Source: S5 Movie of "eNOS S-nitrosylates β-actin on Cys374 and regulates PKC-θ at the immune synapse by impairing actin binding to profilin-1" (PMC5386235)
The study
The authors ask whether nitric oxide made by the enzyme eNOS affects the actin cytoskeleton and the organization of signaling molecules at the immune synapse, the contact a T cell forms with an antigen-presenting cell. They use human CH7C17 Jurkat T cells and follow the kinase PKC-θ, which is recruited to this contact.

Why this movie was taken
It shows a T cell stably expressing active eNOS-GFP (label "PKC eNOS WT"); a companion movie shows a cell with the inactive G2A mutant. The cell was transfected with red fluorescent PKC-θ (called mRFP in the caption, TagRFP-T in the methods) and placed on glass coated with CD3 antibody, which triggers the T cell receptor in place of an antigen-presenting cell. Single grayscale panel: brightness reports PKC-θ; eNOS-GFP is not shown. TIRF microscopy, penetration depth 90 nm, so mainly the surface touching the glass is seen. Recording began immediately after cell addition. 37°C; stated interval 500 ms; printed clock 0 to 407 s; many stored frames seem to be duplicates. Scale bar 10 µm.

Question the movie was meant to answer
How is PKC-θ distributed across the contact with the activating surface, and does this change over time?

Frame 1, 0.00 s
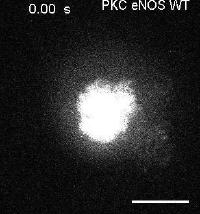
A Jurkat T cell is pressing its membrane onto glass coated with anti-CD3, which engages the T cell receptor complex as an antigen-presenting cell would. In T cells generally, receptor triggering activates phospholipase C-γ1, which produces diacylglycerol in the membrane. PKC-θ binds this lipid through its C1 domains, is held near CD28 where that co-receptor is engaged, and drives NF-κB and AP-1 signaling. Actin polymerizing at the cell edge spreads the contact, while its inward flow carries receptor microclusters toward the center, so actin helps decide where PKC-θ settles. This cell also carries active eNOS, unseen here, and the experiment asks whether its nitric oxide alters that arrangement; the G2A mutant cell is the comparison.

At the start the cell has already made a compact contact about 10 µm across, with a lobed margin that probably marks uneven early adhesion or protrusion. PKC-θ is abundant within the thin layer near the glass, but the signal is saturated, so any ring, cluster or central gathering inside the footprint would be hidden. Because unbound cytosolic PKC-θ close to the glass also shines in TIRF, this brightness does not yet prove recruitment to the membrane. The faint surrounding haze may be scattered light or cell parts lying farther from the glass.

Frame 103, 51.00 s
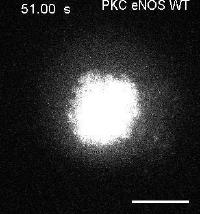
The T cell is spreading over the anti-CD3 surface. Its contact widens from about 10 to 12-13 µm, fastest in the first 15-20 s, when the notch between two lobes fills in, and more gradually afterward. Receptor triggering probably drives this by activating Rac and WAVE2-Arp2/3, so branched actin pushes the margin outward, although settling of the cell onto the glass could contribute early. The edge advances unevenly, little on the side opposite the former notch, which favors real membrane spreading over a general rise in brightness.

PKC-θ extends with the growing contact but is weaker and grainier along part of the newly covered margin, notably next to the former notch. That rim may be thin lamella holding less cytosol, membrane not yet tight against the glass, or a zone where little PKC-θ has been recruited. The interior remains saturated, so central gathering cannot be judged, and without the G2A cell none of this can be credited to eNOS.

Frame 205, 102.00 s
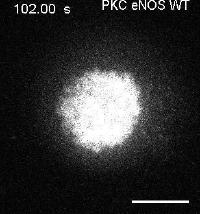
The T cell keeps spreading, but lopsidedly. Its contact widens from about 12.5 to 14.5 µm, mostly between roughly 68 and 94 s, as one flank advances about 2 µm while the opposite margin barely moves. An indentation along the lower margin also fills in, leaving a rounder footprint. Local actin polymerization downstream of the receptor probably pushes out this flank.

PKC-θ enters the new territory but stays sparser there. From about 85 s its signal also falls below saturation across much of the older contact, so internal differences begin to show: PKC-θ is strongest in a broad zone toward the less mobile flank and lower margin, with no compact central cluster. Spreading may be thinning the cell and diluting cytosolic PKC-θ near the glass, or some kinase may be leaving the membrane. Photobleaching could dim the whole contact but would not by itself explain the asymmetry. The patchy remainder is still partly clipped, so a ring or crescent would be premature.

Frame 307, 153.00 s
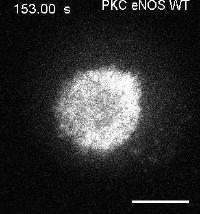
The T cell slows its spreading almost to a pause, and PKC-θ is now distributed unevenly across the contact. The footprint grows only from about 14.5 to 15 µm, while PKC-θ signal falls most in the interior, first detectably around 119-128 s and clearly by 144 s. What remains is a broad peripheral crescent along the less mobile flank and lower margin, fading toward the flank that advanced earlier. This is an incomplete ring, with no central cluster.

The middle was among the most saturated areas at 102 s, so uniform photobleaching is unlikely to explain its greater loss, although clipping may have hidden an earlier gradient. PKC-θ is probably leaving the central membrane, or being retained better peripherally, where actin is densest in other spreading Jurkat cells (PMC4956410). Diacylglycerol alone would not readily produce this rim, because in other T cells it peaks at the middle of the synapse (PMC3994095). Alternatively, the central membrane may be lifting slightly, or organelles may be displacing cytosol there; in Jurkat cells on anti-CD3 the endoplasmic reticulum gathers in the central actin-poor zone (PMC4956410). The crescent shows no inward sweep. Any eNOS contribution still requires the G2A comparison.

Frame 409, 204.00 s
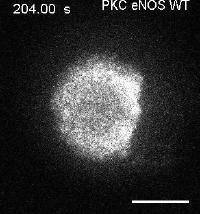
The T cell resumes spreading, now at right angles to its earlier advance. It elongates by about 2.5 µm, to roughly 17 µm, mostly by 180 s, while its width gains about 1 µm. Both ends probably extend by actin polymerization. The less mobile flank stays in place. A shallow notch appears low on that side around 170 s, then the margin beside it pushes out by about 1.5 µm between roughly 185 and 204 s, filling the notch and leaving the flank straighter, with a new lower corner. Local protrusion made this corner; adhesion and actomyosin tension could then hold the edge straight.

PKC-θ remains peripheral. Its low-signal interior broadens, and the crescent thins into a band that is strongest at the upper part of the less mobile flank. A weaker band along the opposite side makes the pattern closer to an uneven ring, with a dim fringe outside it at the upper end, probably thin lamella. PKC-θ shows no central cluster. Photobleaching may contribute to the overall dimming, but the persistent center-to-edge difference suggests local retention, although varying membrane-glass distance remains possible.

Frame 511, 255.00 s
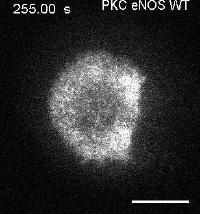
The T cell is still spreading, more slowly, while PKC-θ resolves into an annulus around a depleted center. The contact lengthens by about 1.5 µm, mainly at its upper end, and gains roughly a tenth in area, too little for dilution by spreading alone to explain the interior's further loss of about a quarter of its signal. PKC-θ persists in a broad, weaker band along the flank that advanced earlier. On the less mobile flank its continuous band separates, from about 221 s, into two strong patches near the upper and lower corners, with a weaker stretch between them.

Those corners may be sites of firm adhesion where PKC-θ is held by local lipid signals or actin; a small protrusion at the upper one suggests local actin activity. Closer membrane apposition there could also brighten them. Uniform bleaching cannot explain the sharpening contrast. In other T cells, PKC-θ forms central microclusters only when CD28 is engaged, yet without a CD28 ligand it still settles inside the actin ring (PMC3994095). Anti-CD3 without a stated CD28 ligand may therefore explain the missing central cluster, but not easily an emptied center.

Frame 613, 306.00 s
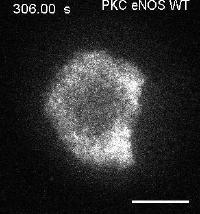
The T cell enlarges only slightly now, by less than a tenth in area, and is mainly reshaping one side, while PKC-θ keeps its annulus around a depleted center. The lower corner of the less mobile flank extends by about 1 µm and sharpens to a point by roughly 280-289 s, and the margin between the two corners becomes more concave. That margin draws back by only a few tenths of a micrometer, so the curve comes mostly from the corner advancing past it. Local protrusion at the corner is therefore probably the main cause; contractile actomyosin between adhesions could restrain the margin, but neither is seen.

PKC-θ shifts its balance along that flank: the lower patch stays strong and broadens as its corner extends, while the upper one fluctuates and ends smaller and weaker. The stretch between them fades until the annulus is nearly interrupted there. Bleaching cannot explain one patch holding up as the rest dims, so PKC-θ is probably retained or recruited locally, unless the membrane there is thicker-folded or closer to the glass. No inward movement toward the center is apparent, so the peripheral pattern looks stable over more than two minutes.

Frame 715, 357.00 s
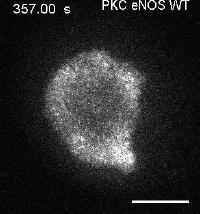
The T cell holds its overall contact area but keeps drawing out the lower corner of its less mobile flank, and PKC-θ follows that corner outward. The tip advances by just under 1 µm, mostly by about 332 s, changing from a sharp point to a blunt projection beside a concave margin. Local actin polymerization probably pushes the tip, while tension between adhesions could keep the neighboring edge curved inward. The upper corner only puts out brief, small points.

PKC-θ remains in an uneven annulus around a depleted center. In the lower patch, its inner part fades while the strongest signal shifts 1-2 µm toward the tip, opposite to the centripetal transport seen for receptor microclusters in other T cells. This could reflect fresh binding near the active edge with release behind it, or cytosol and membrane moving into the projection. The upper patch weakens further, and bleaching may contribute to the general dimming, but not to this outward redistribution.

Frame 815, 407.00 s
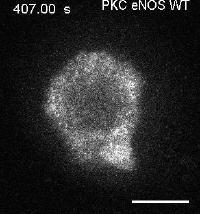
The T cell holds its contact size and keeps PKC-θ in an uneven annulus to the end of the recording. The lower corner makes no further lasting advance: its blunt projection narrows to a point by about 380 s, then pulls back by roughly half a micrometer, as the adjoining lower margin dims. The flank that advanced earlier becomes angular, holding a modest PKC-θ patch at its corner from about 380 s. Tension between anchored corners could explain both shapes, though membrane lifting could also dim the lower margin.

In the lower patch, the strongest PKC-θ signal settles back by about 0.8 µm, roughly half of its earlier outward shift, and extends along the inner edge of the band and partway up the concave margin, where PKC-θ recovers slightly. The outward shift is thus partly reversed rather than a steady transport. Lipid-bound PKC-θ may be exchanging with cytosol as local actin activity shifts. It still does not collect centrally, and the depleted center looks rounder. This cell therefore goes from a saturated, unresolved contact to a lasting peripheral pattern; whether eNOS activity causes it needs the G2A comparison across many cells.

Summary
A Jurkat T cell whose receptors bind anti-CD3 spreads over the glass, probably by actin polymerization at its margin. Receptor signaling in T cells produces diacylglycerol, which recruits PKC-θ to the membrane, although TIRF also detects cytosolic kinase near the glass.

From 0 to 102 s the contact widens from about 10 to 14.5 µm, mainly along one flank. PKC-θ is too saturated to resolve at first. Between about 119 and 153 s it falls most in the interior, leaving a peripheral crescent along the less mobile flank and lower margin. After a near pause the cell elongates to about 17 µm by 204 s, putting out a new lower corner, and PKC-θ approaches an uneven ring. Spreading then slows, and by 255 s PKC-θ forms an annulus with strong patches at two corners.

From 255 to 407 s the contact enlarges little more, reaching about 20 µm in length, and mostly reshapes: its lower corner extends beside a nearly stationary, concave margin, then pulls back slightly. The lower patch stays strongest, the upper one weakens, and the center remains depleted.

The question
PKC-θ becomes peripheral and uneven: an annulus around a depleted center, strongest near the corners of the less mobile flank. This does change over time. Saturation hides the distribution at 0 s; an asymmetry appears at 102 s, an uneven ring at 204 s, and a distinct annulus at 306 and 407 s. No central cluster forms once the interior can be resolved.

The movie answers the distribution question clearly for this cell after about 150 s, but only partly for the early contact. Bleaching may exaggerate the overall decline, and variation in membrane-glass distance or cytosol could contribute to the pattern. In the companion movie, the G2A cell shows the opposite arrangement: PKC-θ stays concentrated centrally from the first frame to 375 s while the visible contact shrinks. That contrast fits an effect of eNOS activity, but it rests on one cell each, with different spreading behavior and strong dimming in the G2A cell, so it cannot establish one.

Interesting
1. The center's emptiness may not mean loss from the membrane. The low-signal zone, roughly 8-10 µm across late in the movie, could reflect PKC-θ release, membrane lifting, or organelles displacing cytosol. In other T cells diacylglycerol peaks centrally and PKC-θ settles inside the actin ring even without a CD28 ligand (PMC3994095), so an emptied center is unexpected. The relative depletion is certain, its cause is not. Co-imaging a membrane marker, inert cytosolic fluorophore and diacylglycerol sensor would separate these.

2. PKC-θ patches persist at corners flanking a concave margin (255-407 s). The concavity comes mostly from the lower corner advancing about 1.7 µm by 357 s, while the margin retreats only a few tenths of a micrometer per interval. Protruding corners may retain the kinase, or membrane may simply lie closer there. I am confident of the association, not of tension. Imaging paxillin and myosin, then inhibiting myosin during recording, would test it.

3. The lower patch shifts about 1.6 µm outward as its corner extends (306-357 s), then settles back about half that distance by 407 s. This suggests PKC-θ exchange following local actin activity rather than steady transport, but cytosol flow is possible. My confidence is low to moderate, from one event. FRAP of the patch with simultaneous F-actin imaging would help.

